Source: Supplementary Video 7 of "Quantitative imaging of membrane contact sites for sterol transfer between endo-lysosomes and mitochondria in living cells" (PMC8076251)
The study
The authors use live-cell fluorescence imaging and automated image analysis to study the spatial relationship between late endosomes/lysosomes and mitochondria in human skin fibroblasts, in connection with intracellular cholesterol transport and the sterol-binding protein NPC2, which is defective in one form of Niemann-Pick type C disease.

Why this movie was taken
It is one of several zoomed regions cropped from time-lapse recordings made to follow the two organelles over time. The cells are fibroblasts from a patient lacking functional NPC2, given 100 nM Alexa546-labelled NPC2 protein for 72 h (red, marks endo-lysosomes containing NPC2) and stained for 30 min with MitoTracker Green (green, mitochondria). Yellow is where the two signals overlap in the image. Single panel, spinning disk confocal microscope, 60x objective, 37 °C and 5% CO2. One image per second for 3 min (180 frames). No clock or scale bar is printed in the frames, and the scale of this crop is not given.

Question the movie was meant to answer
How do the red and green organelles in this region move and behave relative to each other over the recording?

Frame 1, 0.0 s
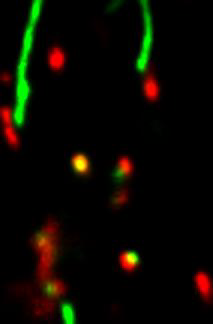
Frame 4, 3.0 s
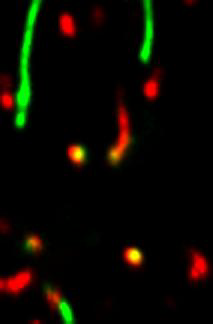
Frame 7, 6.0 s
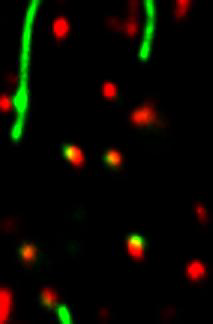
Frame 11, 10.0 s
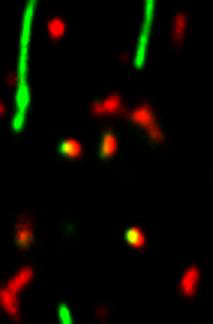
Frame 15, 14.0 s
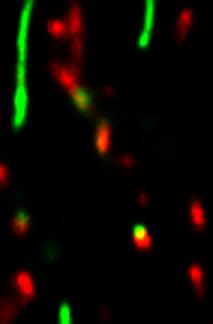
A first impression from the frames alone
Sharp, small MitoTracker bodies are almost never seen without an NPC2 partner. Seen: the bright compact MitoTracker bodies nearly always overlap or adjoin NPC2, apart from brief gaps during runs (such as 15, 25 and 40 s). MitoTracker signal without NPC2 is otherwise a long mitochondrion or a dim, blurred patch. Many endo-lysosomes lack MitoTracker. Inference: a population of independent fragments should sometimes be alone, so this one-way association favours cargo or trapped dye inside a subset of endo-lysosomes, or very stable attachment. It could change how overlap is interpreted as organelle contact.

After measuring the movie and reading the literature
Apparent mitochondria–lysosome separations look like camera delay
In one small cell region, about five bright MitoTracker spots travel with NPC2-filled lysosomes, and all six moments when a bright spot seemed to part from its lysosome fit the red image being taken slightly after the green one; in another region of the same cell such spots are sometimes really alone.

First, what could not be tested: whether the green spots are cargo inside lysosomes. No other mitochondrial marker, unstained cell or mitophagy mutant exists in this set, and the colour offset in slow bodies (~0.12 µm, n=14) is below resolution. Counts come from one cell and about five bright bodies.

What is seen: small sharp MitoTracker bodies here are almost always with NPC2. In 86 of 92 detections the green body lies within 3 px of red in the same frame, against 12-14% for red taken from distant times.

The six exceptions are the useful part. In 6 of 6, red of that frame sits where the green body will be one frame later. In 5 of 6 red was not there a second earlier, and in 5 of 6 red(t-1) lay on green(t), so the lysosome moved with the spot instead of waiting for it. Frame 17 leaves a waiting lysosome possible, and frame 39 fails the second check. Across fast steps, 12 of 14 fit (18 of 20 with looser links); two, frames 28 and 38, do not. Mean red along the path is 1 behind the green and 120 ahead. A pair photographed first in green and then in red explains this. Methods list one camera and two lasers, without a delay, so sequential exposure is inferred. Small steps gave no support: lag correction did not reduce the residual offset (2.5 to 2.8 px).

The source shows this crop as its "kiss & run encounter", with separation arrows at panels 16, 17, 19 and 26. Viewed with the next green frame, each has red on or streaking towards the later green position. For these, dissociation is not well supported. Figs 8-10 track overlap-defined contact sites in the same cell and do not address lag.

The rule is not general. In video 8, 24 of 32 detections are paired, 25 after lag, and 7 remain alone, including frames 165-176. Video 4 has a lone compact rod. This meets part of the reader's refutation condition.

Bleed-through and crowding are unlikely; autofluorescence, internal cargo and outside tether remain. VDIMs (PMC7616637) are the nearest precedent for cargo in a subset of lysosomes. So: observation confirmed in this crop; "cargo or very stable attachment" partly supported, with stable pairing the supported half. Recording both colours at once, or swapping channel order, would settle the lag; a matrix protein and unstained cells would settle identity.

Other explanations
(1) Real kiss-and-run (the authors' reading). For: visible gaps; 7 of 32 video 8 detections unexplained by lag; frame 17 compatible with green moving onto standing red. Against: 6/6 gaps have red on the next green position, 5/6 with red newly arrived. ~0.1 for these six gaps; open for video 8.

(2) Bleed-through. Against: most bright red bodies lack green, bright tubules lack red, colours separate in runs. ~0.02.

(3) Crowding. Against: null 12-14% by time, 25% by direction. ~0.02.

(4) Autofluorescent storage material. No unstained movie; not excluded. ~0.1.

(5) Small mitochondria tethered outside. Not excluded. Lone compact bodies in video 8 favour the existence of independent ones. ~0.4 as identity.

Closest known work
Nearest biology, opened in passages: PMC7616637. MitoTracker-positive, matrix-negative inner-membrane vesicles (VDIMs) found by CLEM in a subset of lysosomes, "always present inside lysosomes". Same: only some lysosomes carry MitoTracker signal. Differs: other cells, EM and matrix markers, no NPC2 cargo.

PMC8076251 (source, opened): same events read as transient.

PMC8833886 (opened in passages): mitophagy and smaller mitochondria in NPC1/NPC2 iPSC neural cells, including a line from GM18455; no pairing of compact bodies with NPC2 lysosomes.

PMC3984138 (abstract only): non-simultaneous two-colour imaging of fast vesicles disturbs association measurements, so the artefact is known in kind.

Left as new: that it accounts for the six gaps measured here and probably the arrowed Fig. 7C separations.

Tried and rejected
Time-shuffled red (rejects chance). Random-direction control. Stationary-red test: rejected in 5 of 6 gaps, not in frame 17. Static-offset test for inside versus outside: uninformative, and lag correction did not shrink it. Continuous tracking of the main body through frames 1-53 failed by swaps; persistence rests on fragments and viewing. The detector also counts short rods and tubule ends as compact in videos 4 and 8, so those percentages mix objects.

